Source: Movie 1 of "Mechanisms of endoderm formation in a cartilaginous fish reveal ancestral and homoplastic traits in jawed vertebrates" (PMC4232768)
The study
The authors examine how early endodermal tissues form in the catshark Scyliorhinus canicula, which develops from a large, yolk-rich egg. They use gene expression, histology, dye labelling of cells and a drug that blocks Nodal/activin signalling.

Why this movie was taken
It is a reference for the stages studied. It shows one catshark embryo in dorsal view, with the anterior of the future embryonic axis to the left and posterior to the right. No drug treatment, fluorescent marker or dye is mentioned; it appears to be an ordinary colour light image. The blastoderm is the disc of embryonic cells lying on the yolk. The caption covers stages 6 to 10 (blastula stages, before gastrulation); stage labels are printed in the frames. Single panel. The printed clock (h:min) runs from 32:00 in the first usable frame, labelled stage 7, to 78:30 in the last, labelled stage 10; what its zero refers to is not stated. Scale bar 1 mm.

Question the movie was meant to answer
How do the size, shape and visible features of the blastoderm change, if at all, over these stages, and do any changes differ between its anterior and posterior sides?

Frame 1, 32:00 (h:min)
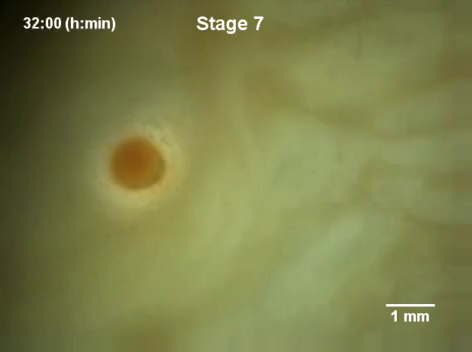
The catshark embryo is at an early blastula stage: a compact, nearly circular blastoderm about 1.1 mm across, sitting on a much larger yolk mass. In an egg this yolk-rich, cleavage is confined to a small disc of cytoplasm, so the embryo builds its layers from a heap of cells while the yolk stays undivided. Sections of stage 7–8 catsharks show a mass of round cells lying on the yolk [PMC1847705]; yolk nuclei also occur in this group but cannot be resolved here.

The blastoderm stands out by its natural colour and density, and is densest in its centre and anterior part, probably because cells are piled several deep there. Its posterior rim carries a duller crescent about 0.2 mm wide with a dark outer edge. This is probably the blastocoel seen through a thin roof: the study's legend places a crescent-shaped blastocoel on this side at early blastula stages, and sections show that roof to be a single cell layer [PMC1847705]. Colour alone does not prove a cavity, but the embryo already looks polarised. The pale ring is the characteristic white area around early blastoderms. There is no notch or embryonic axis.

In catsharks of about this age, Nodal is expressed in a few cells at the posterior border, next to the blastocoel, and Bmp4 on the opposite side [PMC1847705]. No gene is reported here, so this untreated embryo provides the morphological baseline for that polarity.

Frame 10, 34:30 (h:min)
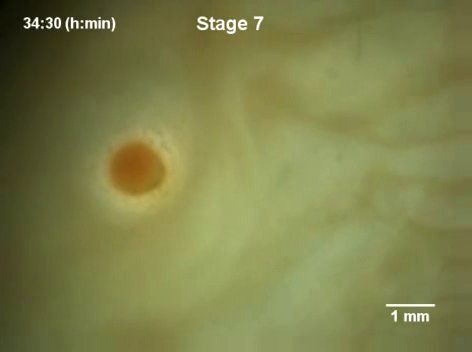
The blastoderm holds its size and shape over these two and a half hours: it stays a nearly circular disc about 1.1 mm across, with a smooth outline, and any widening is within measurement error. The cells are probably still dividing, as expected of a blastula, but added cells need not enlarge the disc if they become smaller or pile up in depth. Individual divisions are not resolved, so this remains a guess.

The disc and its pale surround shift together slightly sideways, by about 0.1 mm, while yolk elsewhere moves by different amounts. That points to passive movement of the soft yolk rather than cell migration.

The duller posterior crescent persists with the same width and contrast, so it is not momentary flicker. It fits the blastocoel that the study's legend places on this side at early blastula stages, and it is the only anterior–posterior difference here: neither margin advances, thickens or indents.

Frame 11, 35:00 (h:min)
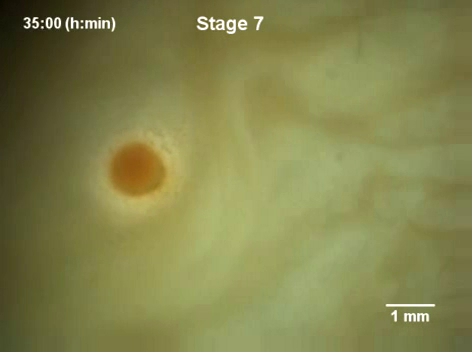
The blastoderm does not visibly change over this half hour. It remains a smooth, nearly circular disc about 1.1 mm across, and neither its anterior nor its posterior margin advances over the yolk. Half an hour is short for an embryo whose blastula stages occupy days, so this stability says only that any spreading is too slow to register here; it does not mean the cells are idle. Division and rearrangement in depth could continue without altering the outline.

The posterior crescent, probably the blastocoel under its thin roof, is unchanged; the slight difference in its tone comes with a small brightening of the whole picture. Small dark specks in the pale surround beside the disc keep roughly the same position relative to it, consistent with inclusions or nuclei in the peripheral yolk, though their identity is unknown.

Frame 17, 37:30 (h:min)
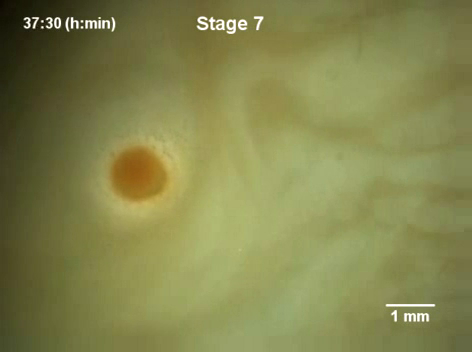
The blastoderm hardly expands: at 37:30 it is about 1.1 mm across with a smooth margin, at most about 4% wider than five and a half hours earlier. Such a small gain is near the limit of measurement, so most cell division is probably being absorbed by smaller cells or changes in depth, as suggested before.

The yolk is what moves. Its streaks posterior to the disc bend, and different parts shift by different amounts, while the disc moves sideways by just under 0.1 mm without changing shape. A small dark spot in the posterior field stays almost still, so the whole egg or camera is probably not shifting as one. Slow flow or settling of fluid yolk, carrying the blastoderm passively, fits better than crawling by its cells, although contraction in the yolk's surface cytoplasm cannot be excluded.

The posterior crescent travels with the disc, as expected if it is the blastocoel inside the embryo rather than fixed uneven lighting. It neither grows nor shrinks measurably, so the cavity seems stable at this point in stage 7.

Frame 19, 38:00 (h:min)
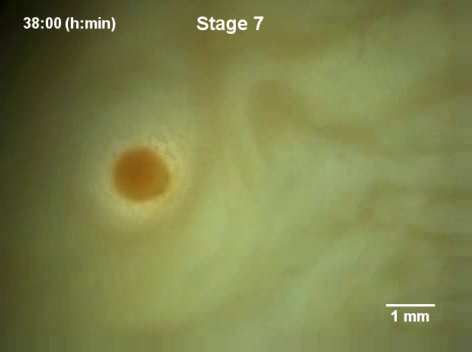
The blastoderm itself does not visibly change in this half hour. It appears about 0.05 mm farther posterior, but the yolk anterior to it, the yolk streaks far posterior to it and the pale surround all jump by the same amount while the picture's brightness changes. The egg, or the view of it, therefore shifted as one piece, and the step is no evidence of yolk flow, surface contraction or crawling cells. Unlike the earlier sideways movement, in which different parts of the yolk moved by different amounts, this one tells us nothing about the embryo's mechanics.

The disc stays about 1.1 mm across with a smooth outline. The posterior crescent, probably the blastocoel, is still clear and has the same width, so the embryo keeps its anterior–posterior difference without either margin advancing on its own.

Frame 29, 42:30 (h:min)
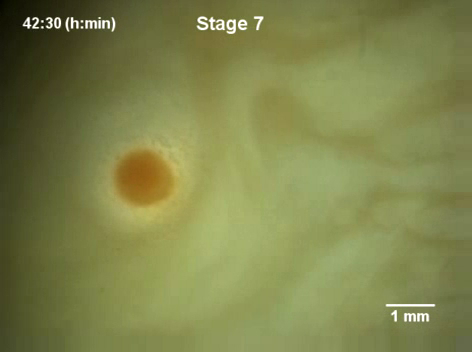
The posterior crescent begins to fade, and the blastoderm starts to spread slightly. The crescent's dark outer edge, still clear around 40:30, is hard to find by 42:30, and the posterior rim brightens toward the tone of its surroundings. If the crescent is the blastocoel, as the study's legend indicates for this side, the cavity is probably being narrowed or hidden as cells fill it or its roof thickens; the surface view cannot tell which. Lighting is an unlikely cause, because the rest of the disc changes much less.

Over four and a half hours the disc widens gradually from about 1.1 to 1.15 mm, roughly 8% more area. The gain is only just above measurement error. If real, it probably reflects cells rearranging outward as division continues.

The disc, nearby specks and yolk streaks are carried together by roughly 0.1 mm, so passive yolk movement continues. Because of this drift, the posterior margin's small displacement cannot be read as active posterior advance.

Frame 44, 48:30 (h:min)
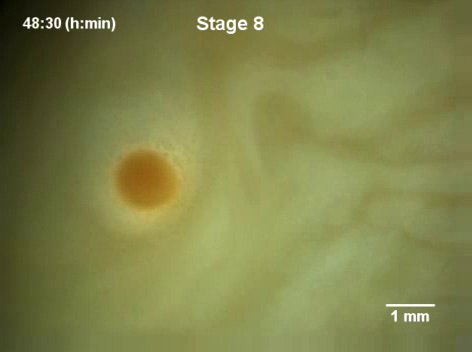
The posterior crescent disappears while the blastoderm spreads slowly, as the embryo passes from stage 7 to stage 8. The crescent is a trace at 44:00 and gone by about 47:00; in its place the posterior rim is a smooth band paler than the centre. The study's legend describes this loss at stage 7 as the disappearance of the blastocoel. Cells probably occupy or cover the space, but collapse of the cavity would look similar from above.

Over six hours the disc grows from about 1.15 to 1.2 mm across, roughly 10% in area, and stays nearly circular, with no jump at the stage change. Dividing cells are probably flattening or rearranging outward, though added cells or thinning cannot be separated from above.

The anterior margin barely moves, while the posterior margin and one lateral margin each shift outward by just under 0.1 mm. The yolk behind the disc hardly moves now, so drift explains little of this, but the lateral shift argues against a purely posterior process. The rim has no thickening or notch.

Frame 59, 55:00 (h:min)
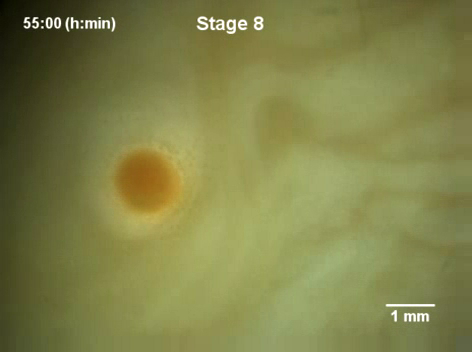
The blastoderm keeps spreading slowly through stage 8, from about 1.3 to between 1.3 and 1.4 mm across, or roughly 10% more area in six and a half hours. The pace resembles that of the previous interval, so this now looks like a sustained trend rather than tilt or focus. Cells are probably rearranging outward and flattening while they divide, though single cells are not resolved.

The anterior margin again stays nearly still, while the posterior margin moves out by about 0.05 mm and the same lateral margin by nearly 0.1 mm. The larger lateral shift argues against a purely posterior bias; even spreading plus slight drift still explains it. The posterior-lateral edge is paler than the centre, which could mean fewer cell layers there, but lighting remains possible.

Dark specks become visible farther around the posterior rim. They could be yolk inclusions or vacuoles, perhaps within the syncytial cytoplasm, but their identity is unknown. No thickened rim or notch appears.

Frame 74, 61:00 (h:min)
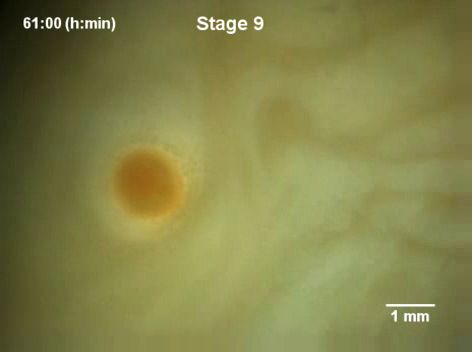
The blastoderm spreads a little faster as the embryo passes from stage 8 to stage 9. It widens from about 1.35 to nearly 1.5 mm in both directions, roughly 15–20% more area in six hours, with no jump between stages. The margin also appears to close in on the outer edge of the pale surround on the lateral side where it advances most, which passive carriage alone would not produce. Cells are probably flattening or intercalating outward over the syncytial yolk surface, but contraction in that surface could help pull them.

The anterior margin advances only about 0.03 mm, against about 0.1 mm at the posterior margin and the same lateral margin. The posterior yolk streaks shift slightly posteriorly too, so even spreading plus drift remains possible. A paler posterior-lateral band now contrasts more clearly with the dense centre, perhaps because it has fewer cell layers. Some posterior specks become harder to see; the advancing margin may have covered them, or focus may have changed. There is still no notch or clear axis.

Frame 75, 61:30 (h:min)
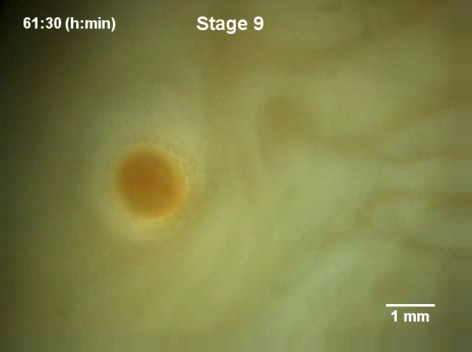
The blastoderm does not measurably spread in this half hour and stays just under 1.5 mm across. It appears about 0.03 mm farther posterior, but yolk on every side of it, anterior as well as posterior, jumps by the same amount while the brightness drops. The egg or the view shifted as one piece, so the step says nothing about yolk flow or cell movement. At the recent rate of roughly 0.1 mm in six hours, half an hour of spreading would add only about 0.01 mm, too little to detect, so spreading may well be continuing.

Dark specks around the posterior rim and one lateral side are sharper again. Their return in the same step makes a change of focus a better explanation for their earlier blur than cover by the advancing margin. They are still unidentified. The paler posterior-lateral band persists beside the dense centre, but the rim has no notch or thickening, and no new anterior–posterior difference appears.

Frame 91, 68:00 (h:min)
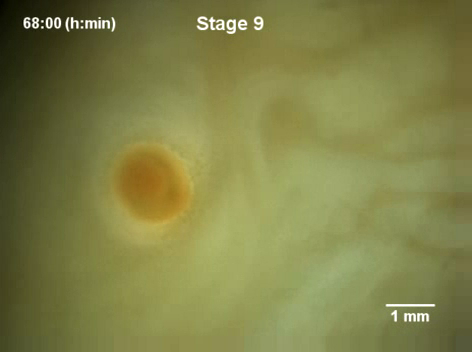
The blastoderm keeps spreading, and an internal difference appears on its posterior side. Over six and a half hours within stage 9 the disc widens from about 1.4–1.5 to 1.5–1.6 mm, with just under 20% more area. The posterior margin advances about 0.1 mm and one lateral margin slightly less, while the anterior margin stays nearly still. Yolk close behind the disc also shifts posteriorly, so drift accounts for part of this bias. However, the posterior margin comes closer to the specks beside it, so carriage alone is not enough.

A small darker patch, about 0.2 mm across, emerges just inside the posterior margin. It is faint at 63:00, clear from about 64:00–65:00, and moves with the disc, so it is not flicker or fixed lighting. A faint paler band comes to lie between it and the dense centre. The patch lies on the same side as the crescent of early stage 7, so a cavity opening again under thin cells is plausible; gathered cells or a change in yolk contact would also fit. In other catsharks at stage 9, Nodal, Vg1 and Wnt8 are expressed at this posterior margin [PMC1847705], but nothing here shows cells moving inward or becoming endoderm.

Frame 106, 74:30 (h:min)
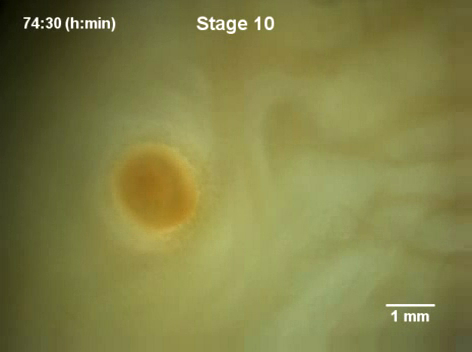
The blastoderm keeps spreading at a similar pace as it passes from stage 9 to stage 10, from about 1.55 to 1.6–1.65 mm in mean diameter, with an oval shape drawn out toward the posterior-lateral side. The posterior and one lateral margin advance by about 0.1 mm, while the anterior margin hardly moves. Yolk close behind the disc shifts posteriorly too, so drift still contributes. But the lateral margin also narrows the pale surround, supporting real spreading over the yolk, probably by cells flattening or intercalating. The disc's dense centre fades faster than its surroundings, as a thinning heap of cells would.

The posterior dark patch stays distinct until about 71:30, set off from the centre by the paler band, then loses its compact outline and becomes a diffuse strip along the inside of the posterior rim. A cavity widening beneath thin cells would fit. So would redistributed deep cells: at stage 10, sections of other catsharks show a blastocoel with densely packed cells anterior to it and looser cells posterior to it [PMC1847705]. From about 72:30 the posterior-lateral rim takes on a denser tone than the other rims. There is no notch or visible inward movement of cells.

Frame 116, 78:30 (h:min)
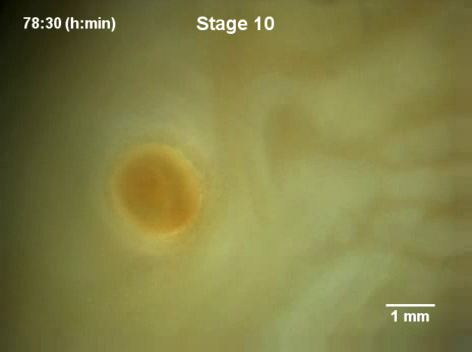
The blastoderm is still spreading at the end of the blastula stages. Over four hours it gains roughly 5–10% in area, reaching about 1.65–1.75 mm in mean diameter and nearly 1.9 mm along its longest direction, at much the same pace as before. The anterior margin stays almost still while the posterior and same lateral margins advance by about 0.05–0.1 mm. Yolk close behind the disc moves posteriorly by about 0.05 mm, so drift may still explain much of the posterior shift.

Inside the disc, the paler band persists between the dense centre and a posterior strip, and the posterior-lateral rim becomes the densest part of the margin while the centre and other rims lighten. A thickening of the posterior margin marks stage 10 in this species [PMC1847705], and this rim may be its first sign; deep cells gathering there or the edge of the blastocoel would look alike, so histology would be needed to tell.

Since 32:00 the disc has more than doubled in area, probably by cell rearrangement and flattening alongside division. Its posterior side again looks different, but no notch, overhang or inward cell movement shows that gastrulation has begun.

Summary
The catshark blastoderm is a disc of cells on undivided yolk that enlarges slowly before gastrulation while a posterior difference fades and another appears. At 32:00 (stage 7) it is about 1.1 mm across, with a dull crescent along its posterior rim that the study's legend identifies as the blastocoel. The crescent stays clear to about 40:30, fades through 42:30 and is gone by about 47:00, near the end of stage 7. The disc widens only about 4% by 38:00, then reaches about 1.2 mm at 48:30 (stage 8), 1.4–1.5 mm at 61:30 (stage 9) and 1.65–1.75 mm in mean diameter at 78:30 (stage 10; nearly 1.9 mm at its longest), about 2.5 times its starting area. It changes gradually across the stage labels. On one lateral side the white area around it shrinks from roughly 0.4 to 0.2 mm, so the disc gains ground over the yolk. Its dense centre lightens while the yolk nearby does not, as expected if the cell heap thins. Cells are probably flattening and rearranging outward while dividing, but none are resolved.

Soft yolk carries the disc, unevenly and most in the first ten hours; two sudden steps, just before 38:00 and 61:30, move the whole view and are not biological. A dark patch appears inside the posterior margin from about 64:00 and becomes a diffuse strip by 74:30; the posterior-lateral rim is the densest margin by 78:30. No notch, overhang or inward cell movement appears.

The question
Size is clear: slow enlargement from the start, about twice as fast later. The outline stays smooth, and becomes slightly oval by 61:30.

The anterior and posterior sides differ inside the disc. The early crescent (32:00–42:30) and the later patch, paler band and dense rim (64:00–78:30) all lie on the posterior or posterior-lateral side. This agrees with other work: Nodal marks the posterior border, next to the blastocoel, by early blastula stages, and the posterior margin thickens at stage 10 [PMC1847705].

Biased spreading is less certain. The posterior margin moves about 0.7 mm and the anterior stays nearly still, but yolk close behind the disc shifts 0.35–0.4 mm the same way, and a dark yolk patch farther off about 0.25 mm. Even spreading plus carriage therefore explains at least half. A modest posterior excess may remain, but the anterior edge is shaded and blurred.

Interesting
The blastocoel crescent disappears within a few hours, before spreading is at its fastest. Cells may fill the cavity, or its roof may thicken or sink. The timing is fairly sure, the mechanism a guess. Sections along the axis at 36, 42 and 48 hours would decide.

The late posterior patch may be a cavity reopening, and the denser posterior-lateral rim the first thickening of the margin where endoderm will later arise. The pattern is moderately sure, its meaning weakly so. Sections at 66, 72 and 78 hours, with staining for Nodal targets and endoderm genes, would distinguish these; lighting from several angles would exclude shading.

Spreading speeds up from about 0.01 to 0.015–0.02 mm per hour in diameter without a clear start. Cells may shift gradually from cleaving in place to flattening or intercalating; cell counts and tracking would test this.

Dark specks of tens of micrometres lie in the pale surround, most clearly near the posterior and one lateral margin, and are harder to see by 78:30. They could be vacuoles, yolk inclusions or large yolk nuclei, which sharks are known to have [PMC11136554]. I am unsure; DNA and membrane staining would identify them.

